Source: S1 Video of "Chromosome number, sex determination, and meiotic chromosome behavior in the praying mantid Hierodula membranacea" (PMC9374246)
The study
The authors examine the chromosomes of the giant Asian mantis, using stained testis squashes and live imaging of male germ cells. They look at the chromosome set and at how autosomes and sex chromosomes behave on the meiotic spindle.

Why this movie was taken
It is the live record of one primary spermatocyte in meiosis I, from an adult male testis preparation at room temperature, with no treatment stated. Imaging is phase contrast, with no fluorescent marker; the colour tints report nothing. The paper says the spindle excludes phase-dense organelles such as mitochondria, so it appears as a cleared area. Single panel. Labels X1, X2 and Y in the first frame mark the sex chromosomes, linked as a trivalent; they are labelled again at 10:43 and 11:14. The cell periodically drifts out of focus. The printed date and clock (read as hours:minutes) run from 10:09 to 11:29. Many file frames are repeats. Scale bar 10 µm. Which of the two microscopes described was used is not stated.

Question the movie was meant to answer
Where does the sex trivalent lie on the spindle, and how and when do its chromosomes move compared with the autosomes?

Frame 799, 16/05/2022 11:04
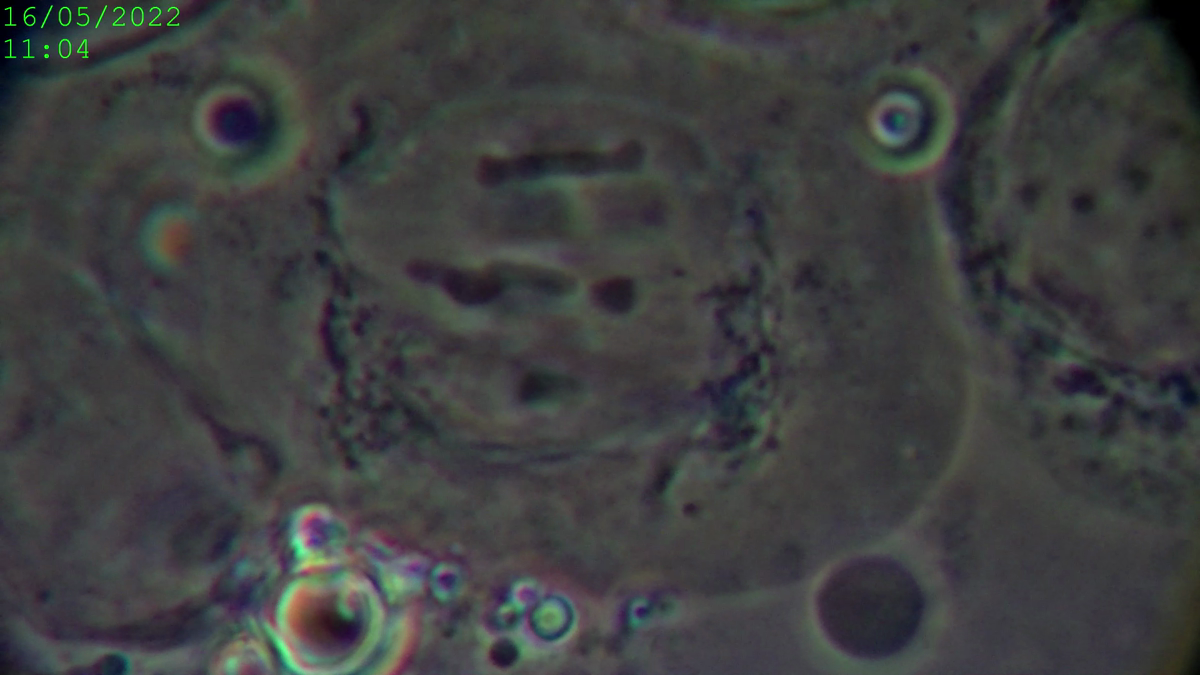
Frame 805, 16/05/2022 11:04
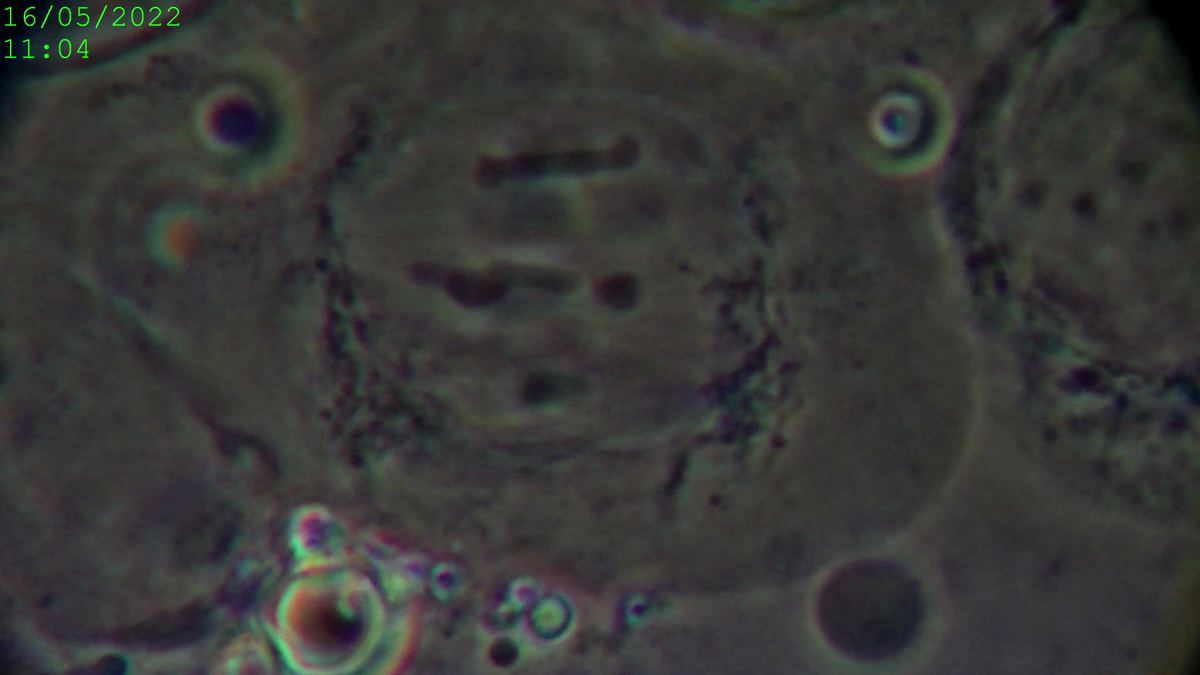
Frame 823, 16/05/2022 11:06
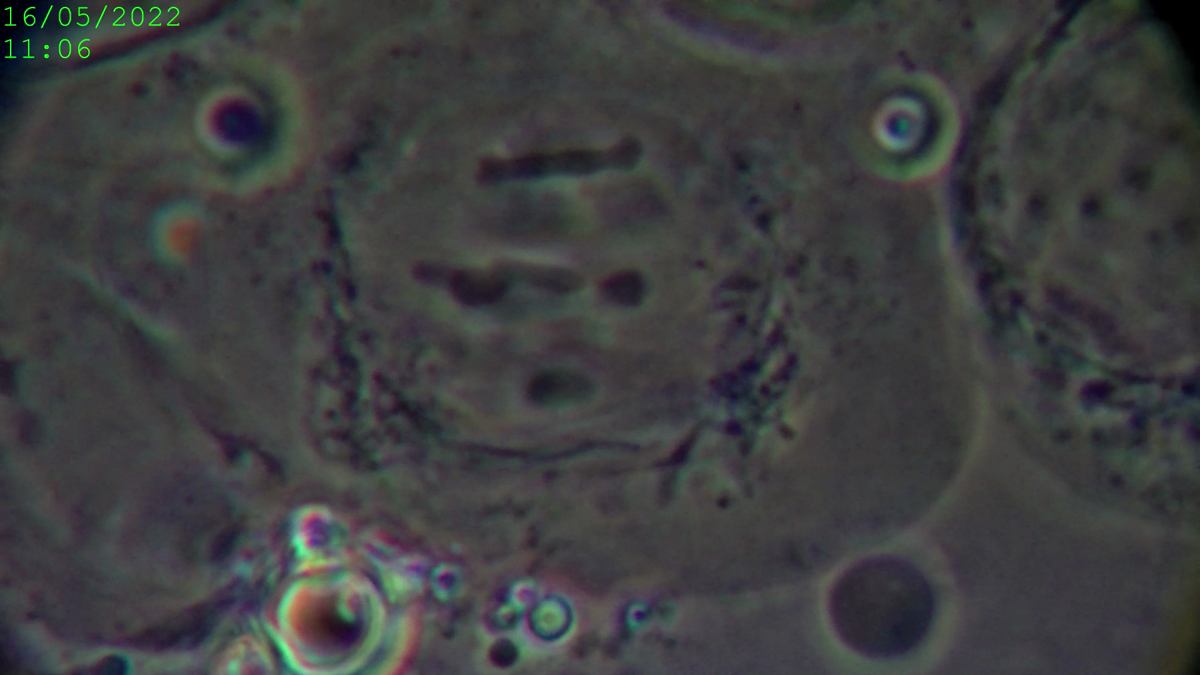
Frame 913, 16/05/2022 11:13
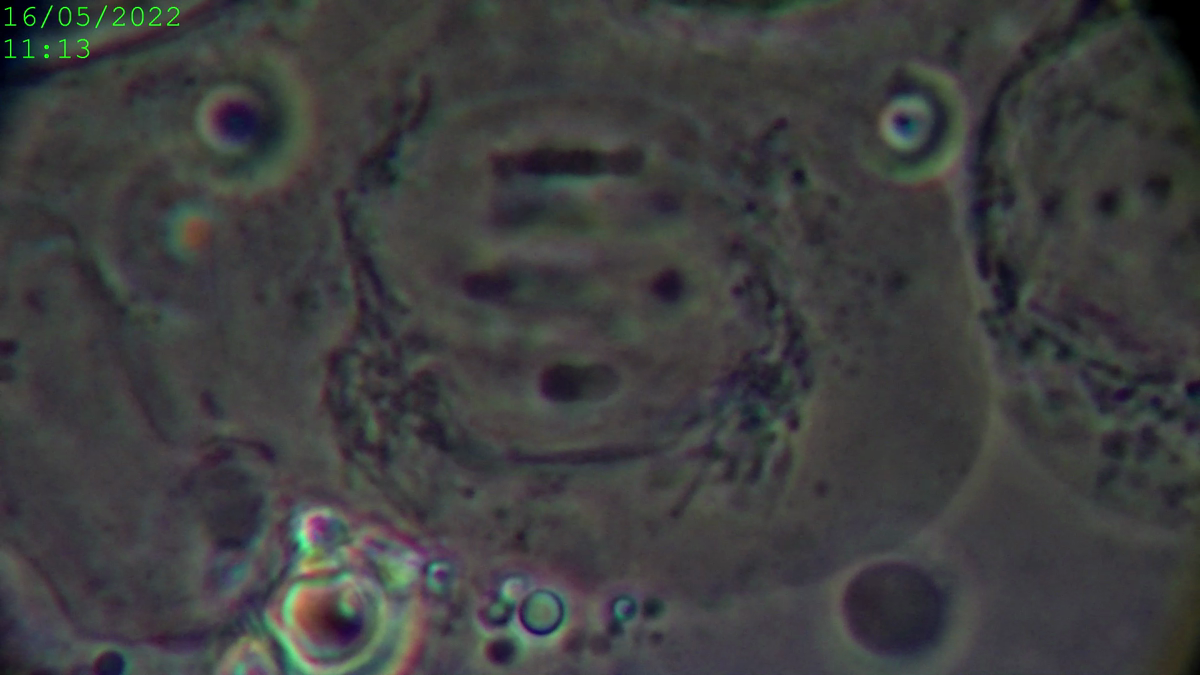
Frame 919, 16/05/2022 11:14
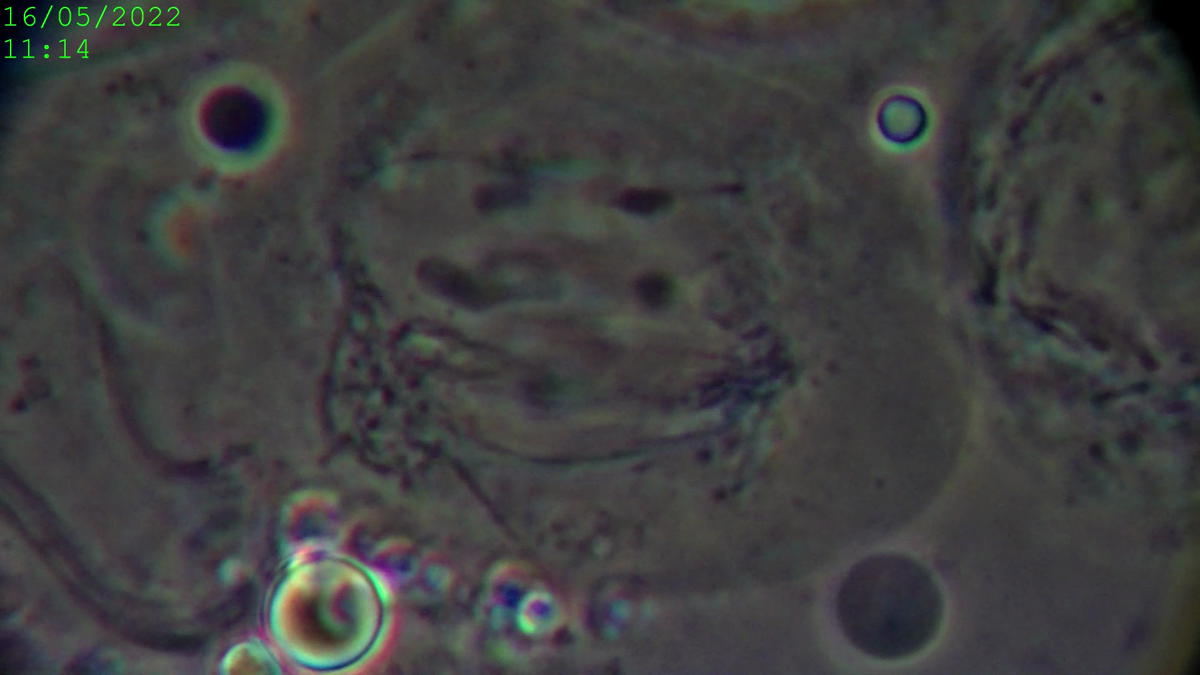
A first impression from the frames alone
Y leaves metaphase position before the rod bivalent releases, and only the Y side moves at first. Seen: from about 11:08 to 11:13 the distance from the dense X lobe to Y grows from just under 8 to nearly 10 µm, while the X lobe stays put and the rod bivalent on the same spindle stays whole. Known: if a link under opposed tension is cut, both sides are expected to move. Inference: the X–Y link may loosen before the autosomal links, with only Y free to move at first. The X side may already have been as far poleward as its fibres would take it. Alternatively a weakening link stretches. The background describes nothing about one-sided onset or a sex-chromosome lead. Tilt and one cell limit the claim.

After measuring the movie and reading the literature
Y pulls from X before one rod parts
In the one mantis cell filmed, the Y chromosome starts moving away from the X chromosomes at least five minutes before one neighbouring rod-shaped chromosome pair comes apart, but it is not shown that the sex chromosomes go first overall or that only the Y side moves.

What could not be tested comes first: this is one cell in one focal plane, so 3D positions, repeat cells and 10 of 12 autosomal pairs are out of reach. 'Sex chromosomes first' is not shown.

A mantis male carries two X chromosomes and one Y joined as a trio on the first meiotic spindle. The reader noticed Y leaving while a neighbouring rod-shaped pair is still joined, with the X side still.

The first half holds in 1 of 1 cell and for 1 clear pair. With one true image per 30 s, the X-Y distance stays near 7.9 um, turns upward at about 11:07.7 (11:06.6 by template) and reaches 9.5 um at 11:13. It goes on to 12 um at 11:16 and 14 um at 11:18. A gap of about 3 um opens between X1 and Y while the rod stays unbroken. The rod is seen parted at 11:18, having been out of focus from 11:14.

Focus counts against the number: one earlier refocus changed it by 1.7 um. The rise survives because slow focus drift had previously shortened the distance and because refocusing did not undo it.

The second half is only partly right. X is still relative to the rod, debris or the picture. But the spindle slides toward the Y side; relative to both sheaths, or the lower bivalent, X moves 0.56-0.68 um its own way and Y 1.07-1.18 um. After 11:14 both sides move about equally. Y moves more at first; 'only Y' is not established.

A second, blurred autosome seems to part 2.5-4.5 min after X-Y in 13 usable fits, but a third measuring band shows no net widening, a bright gap is present throughout, and its gap is already about 4 um at 11:14. It may have loosened sooner. So the rod may simply be late.

The authors report that anaphase had started by 11:14 and that sex chromosomes and autosomes separate together in five cells. In their Fig 3A cell Y and one autosome look parted by the same minute or two, and Fig 3C is symmetric, though which cell it plots is unclear. Figs 1 and 2 do not show anaphase. The nearest other paper, on a related mantis, says 'nearly simultaneous'.

My reading: ordinary anaphase with several minutes of spread, and one late rod in one cell. Seen: order of X-Y and that rod. Untested: link release, order among the rest, and any cause.

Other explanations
1. One-sided release, only Y free at first (about 12%). For: X -0.06, Y +1.68 um against the rod. Against: X -0.40 to -0.68 um in three internal frames (sheaths, lower bivalent, interpolation); the rod is at the spindle edge and drifts differently.

2. Stretch of a still-joined link (about 13%). For: grey material persists beside X toward Y; phase contrast cannot exclude a thin tie; the paper itself notes phase-dense connections. Against: a 1 to 3 um visible gap and no stall.

3. Focus or tilt artefact (about 8%). For: a refocus shifted the measure by 1.7 um; X blurs after frame 865. Against: slow focus drift earlier shortened the distance; tilt alone would need about 5 um of depth difference at the start, when X and Y were both sharp (inference); refocus at 11:14 gives 10.3 um, not a return to 7.9.

4. X-Y and nearly all autosomes start together and only the rod is slow (about 7% as a distinct case; it shades into the best explanation). For: source text; the second bivalent's unstable baseline and early gap. Against: 13 usable second-bivalent fits put it 2.5-4.5 min later.

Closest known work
PMC9374246 (source, opened): same species and movie; reports X1X2-Y separation under way by 11:14, simultaneous with autosomes. What is left as new: in this cell, the widening starts by about 11:08 while one rod stays whole to 11:13.5.
PMC11477388 (opened by passages; nearest other paper): Rhombodera megaera, same trivalent, 10 living cells, 'nearly simultaneous'; Y binds a brighter microtubule bundle than either X. No onset order per chromosome.
Pholcus phalangioides: delayed X1X2-Y separation, known here only through the source's citation, original not opened; the opposite order, but the same kind of asynchrony.
PMC9836407 (opened by passages): Pholcus karyotypes; passages found do not time X-Y against autosomes.
PMC7405647 (opened by passages): crane-fly tethers and coupled partner movement.
Searches 13-15, 19-21, 26 gave no title or abstract opening on an early mantid trivalent release; this is a limited search.

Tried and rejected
Thresholded rod length in a check was unstable (3.6-8.6 um) because the bar broke at threshold; replaced by a fixed-background contour. The X2 left tip was rejected as a kinetochore marker: it fades with focus, and the paper places the kinetochore at the bend. Single onset of 11:11.8 for the second bivalent was re-tested with 18 band/threshold/smoothing settings and a template: range 11:10.3-11:12.4, and the upper-band six are unusable because the baseline falls and there is no net widening. The earlier statement that this bivalent keeps constant spacing is therefore softened. Matching Fig 3C to this cell failed. Sheath matches are weak (0.63-0.70).

